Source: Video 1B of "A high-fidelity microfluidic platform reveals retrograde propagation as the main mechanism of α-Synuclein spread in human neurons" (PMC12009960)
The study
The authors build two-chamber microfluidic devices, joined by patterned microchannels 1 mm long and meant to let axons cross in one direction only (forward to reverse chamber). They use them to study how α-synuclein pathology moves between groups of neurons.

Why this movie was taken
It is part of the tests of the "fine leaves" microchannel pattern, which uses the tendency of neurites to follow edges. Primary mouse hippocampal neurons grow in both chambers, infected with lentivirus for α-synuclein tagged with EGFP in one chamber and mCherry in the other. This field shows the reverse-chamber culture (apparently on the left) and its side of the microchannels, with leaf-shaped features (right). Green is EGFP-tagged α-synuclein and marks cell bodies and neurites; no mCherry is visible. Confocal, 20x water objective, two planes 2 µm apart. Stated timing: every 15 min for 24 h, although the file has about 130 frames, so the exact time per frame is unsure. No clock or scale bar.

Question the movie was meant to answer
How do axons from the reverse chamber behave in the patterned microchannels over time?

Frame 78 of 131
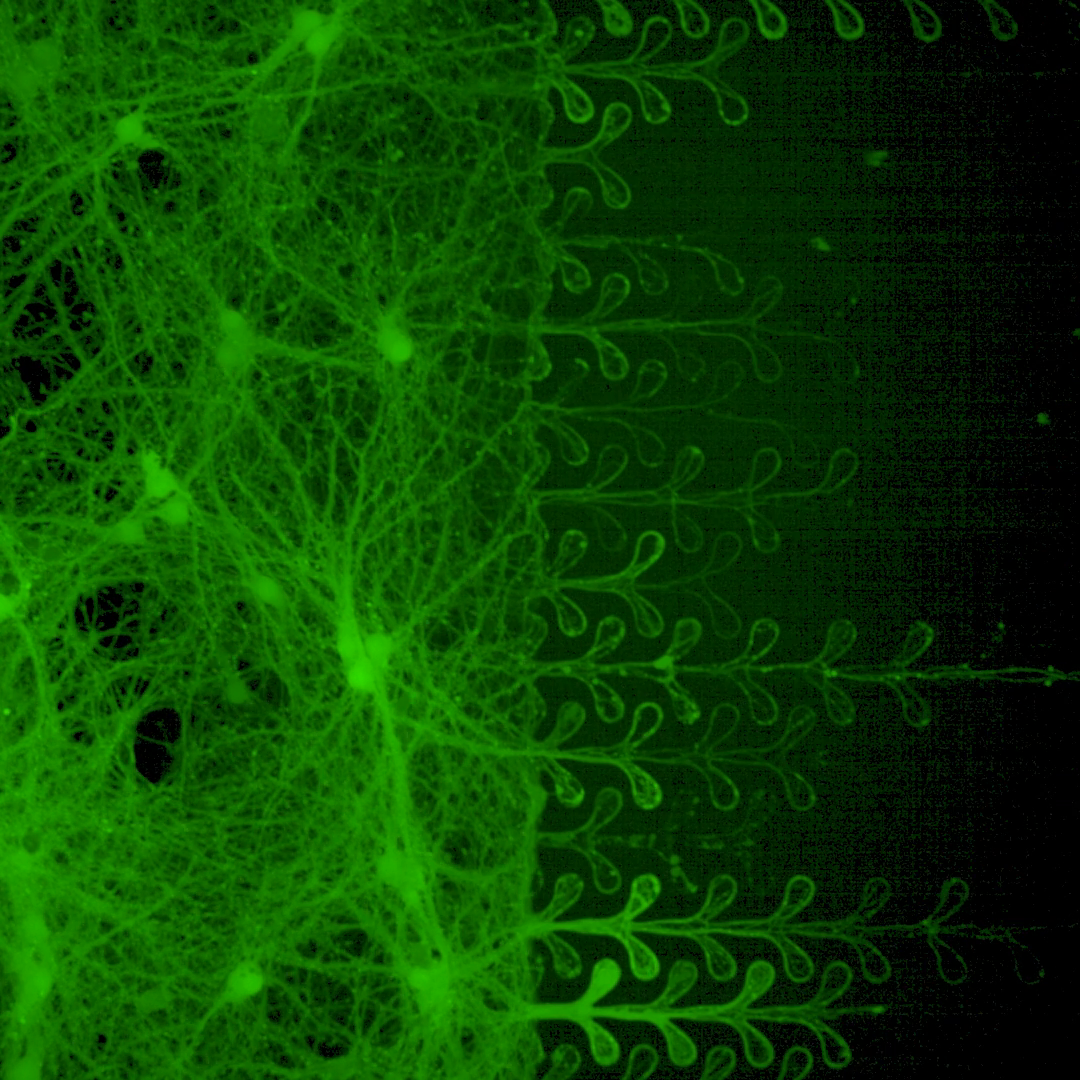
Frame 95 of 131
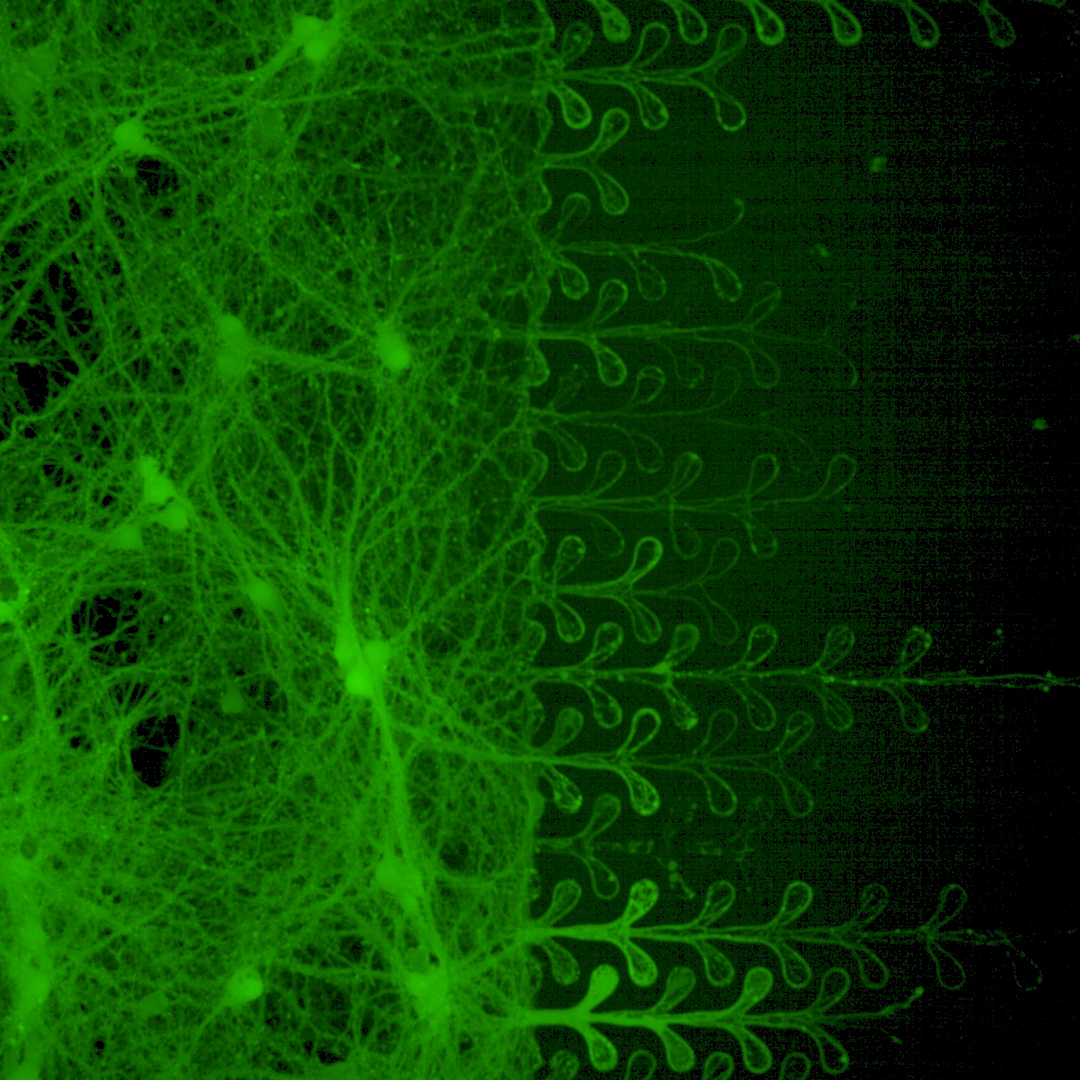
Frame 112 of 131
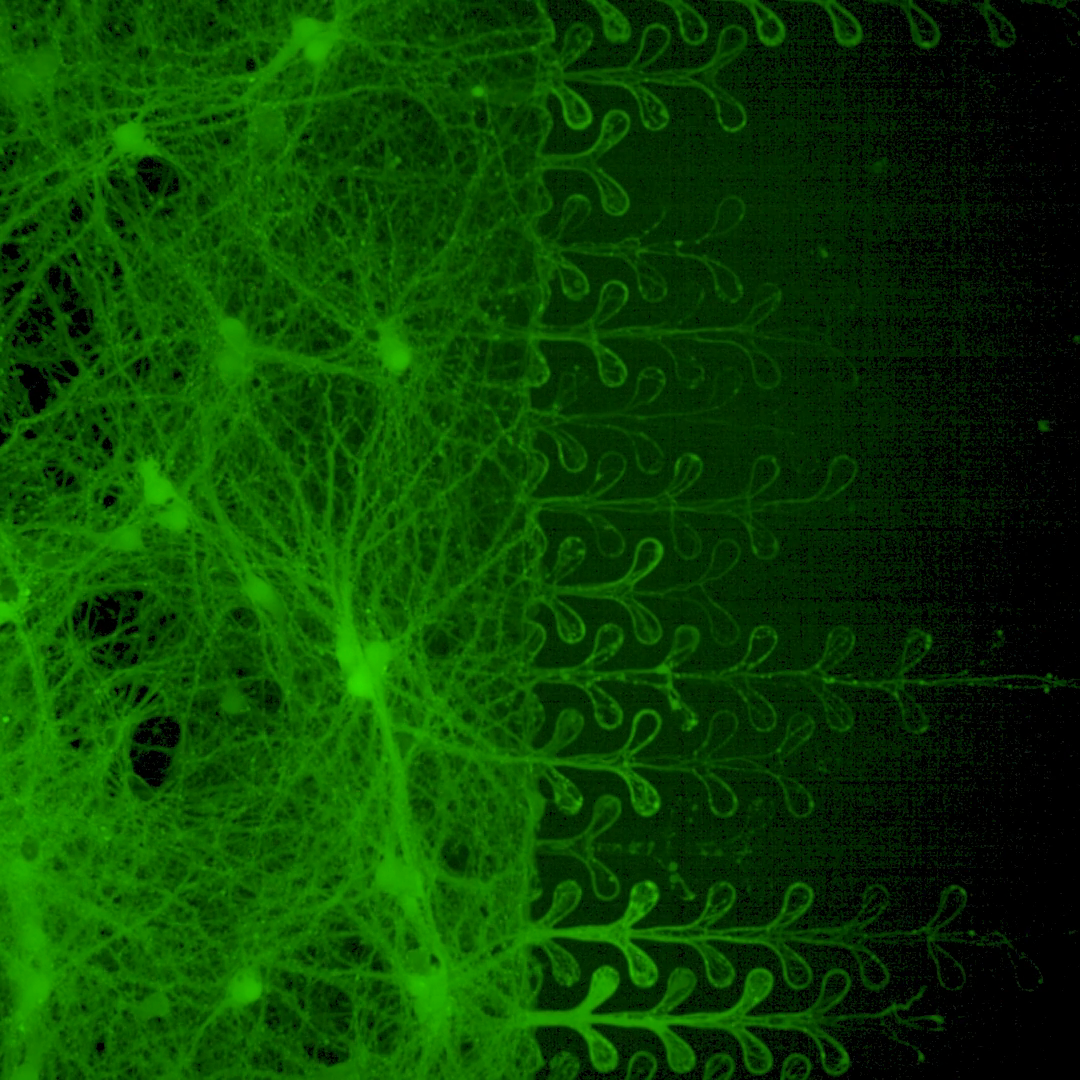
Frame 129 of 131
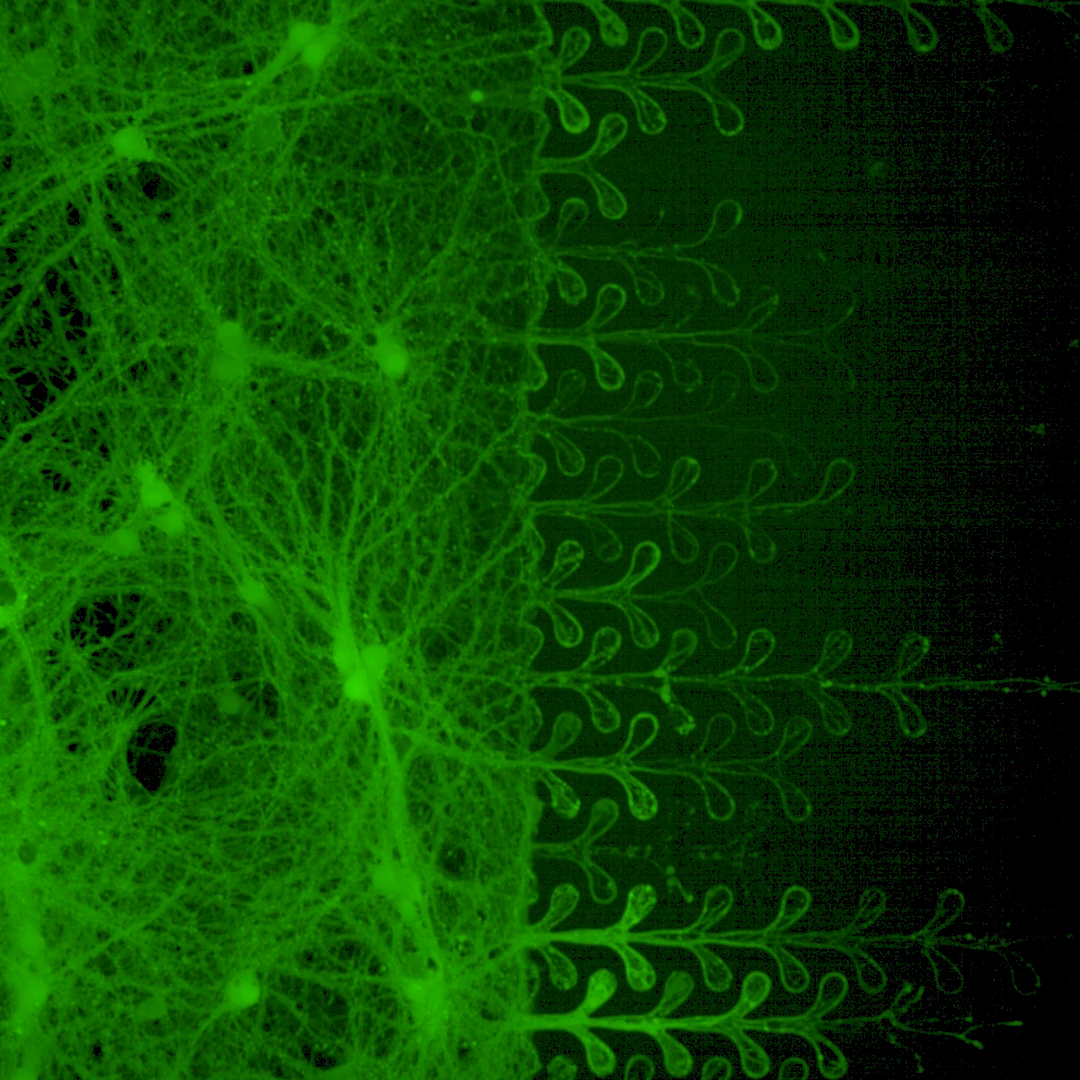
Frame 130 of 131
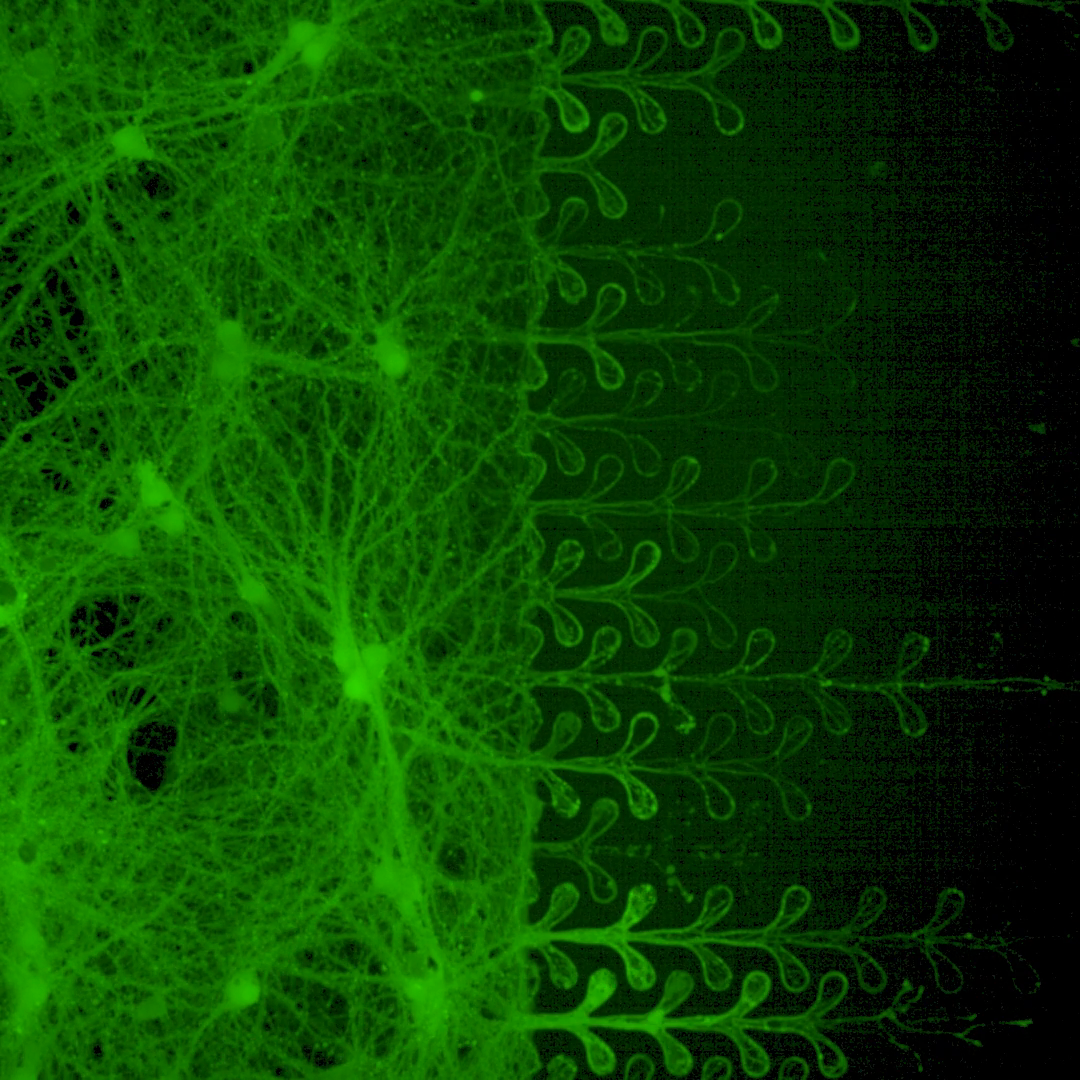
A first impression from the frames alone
The same leaf is rounded in one direction, then in the opposite direction. Frames: a bright tip enters this leaf by the outer wall, rounds it and comes down the chamber-side wall by about frame 108, leaving an outlined loop. Later a bright body enters by the chamber-side wall, rounds the end and moves down the outer wall to near the stem by frame 130. Inference: the leaf can be toured either way, so the entry wall, not just the leaf shape, may set whether an axon is sent home or onward. A body going around this way would leave the leaf on the outward side, which would be a leak in the one-way design. It could also be a wave or cargo moving on the axon laid down earlier.

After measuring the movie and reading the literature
Dead-end leaf toured in both directions
In one dead-end side pocket, a nerve-fibre tip circled one way and parked at the mouth, and a bright body then circled the opposite way along the same track; whether that was a second growing fibre or a wave is unsettled, and its exit was not filmed.

The device relies on axons following walls: one growing the wrong way should be led into a leaf-shaped dead end and held there or sent home. The reader saw one leaf rounded in one direction, then the other. That motion is real, in one leaf. A bright tip enters the upper leaf by its outer wall (frames 84-88), lingers, descends the chamber-side wall (104-107) and parks at the neck by frame 110, leaving an outline. The parked spot brightens until frames 116-117; then a second body appears beside it and the spot loses about a third of its signal. This body climbs the chamber-side wall, stalls during 120-125, rounds the end and is descending the outer wall in frame 130, where the film ends.

What that body is remains unsettled. No membrane or actin marker exists, and two adjacent fibres cannot be separated. For a second process, the chamber-side wall stays brighter behind it (11.3 to 18.5 and 12.8 to 18.8 grey levels) while the wall ahead does not rise, and an earlier body on the same axon left little change. The neck beside the parked spot also stays brighter (36 to about 101). Against it, the middle of the neck falls back towards its earlier level, only three to five frames follow on the wall, and 4.75% to 7.5% of random control boxes brightened as much. I put a second process at about 0.55, a wave or swelling on the first axon at about 0.35, and the first axon's own tip or branch at only about 0.35.

Video 1A gives related behaviour, not a repeat. One leaf pair, probably one axon from the forward chamber, is toured three times, always in by the chamber-side wall and out by the outer wall. With the main movie, this shows entry by either wall, but no single leaf there is toured both ways.

The suggested outward leak is untested here and finds no support. Leaves lean away from the chamber, with a sharp outer corner, and axons are reported to avoid turns over 90 degrees. In Video 1A three of three outer-wall exits crossed into the opposite leaf and none ran onward, from one pair only. Whether entry wall sets exit was not scored.

The paper appears to show the first tour in Fig. 1E and says axons stay trapped or double back; Supplementary Figs 2-4 add crossings and trapped axons, not direction. Turns of up to 180 degrees in traps are already published (PMC5688062). What is left is a small unreported detail, from one leaf.

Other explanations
(1) Growth-cone-like wave or bulk alpha-synuclein-EGFP swelling moving back along the first axon; about 0.35. For: follows the laid track, rounded body, mid-neck signal falls back towards its earlier level, step within the 5-7% tail of controls. Against: chamber-side wall and nearest neck stay brighter to the end; an earlier body on this axon left little; published actin waves run mainly from cell body to tip, the opposite of what is needed on the first axon. (2) Another axon from the channel (streak at x 645-670 in frame 116; x 660-670 reads 382 in frame 117's neighbour, frame 116) or from the lower leaf (body at (697,259) f115), following the old fibre; about 0.2, counted inside the 0.55. For: timing; channel s10-28 rose 11.1 to 21.3, and x 645-655 rose 85±63 to 202±38, though it had been 226-238 earlier. Against: the parked blob dims as the body leaves. (3) Retraction: under 0.05; the wall does not fade. (4) Motor-driven cargo: under 0.05; net speed far below about 1 micron per second quoted for puncta, but sampling is sparse. (5) Drift, focus or display artefact: under 0.02 for the motion (the body is tracked through 14 frames); the brightness step is less secure.

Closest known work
Nearest opened: PMC5688062: hippocampal neurites in asymmetric microchannels follow boundaries into traps, change direction by up to 180 degrees and can overcome a single trap. Same: turning in a trap. Left as new: one leaf traversed in both directions in sequence (n=1), and repeated circling of an opposed leaf pair (n=1 pair). PMC12009960 (source, passages read): trapping and doubling back, first tour shown. PMC11497309: axons follow edges and avoid turns over 90 degrees. PMC10213452: stomach-shaped guides, about 90.6% in the wanted direction (quoting Girardin 2022). PMC4630305: barbed one-way channels. PMC4805541 and PMC5741660: actin waves at 2-3 microns per minute, mainly towards the tip; basis of rival 1. All opened in passages, not in full.

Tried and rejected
Rejected: retraction (wall does not fade) and drift or display as the cause of the motion. Weakened by my own check: the brightness step as proof of a second process (random-box control, 4.75% and 7.5% as large; mid-neck falls back). Not supported: outward leak (geometry; 0 of 3 onward exits in Video 1A). Failed or untested: the automatic tracker for tour 1 stayed on the shared neck, so tour 1 rests on kymograph and montage; the survey of other leaves was too coarse to score entry wall against exit, so the reader's rule is untested; exit after frame 130 is not filmed; two adjacent fibres cannot be resolved. Fig. 1E times do not fit one frame interval (0-3 h about 10-12 frames, 0-12 h about 74), so no speeds per hour are given.

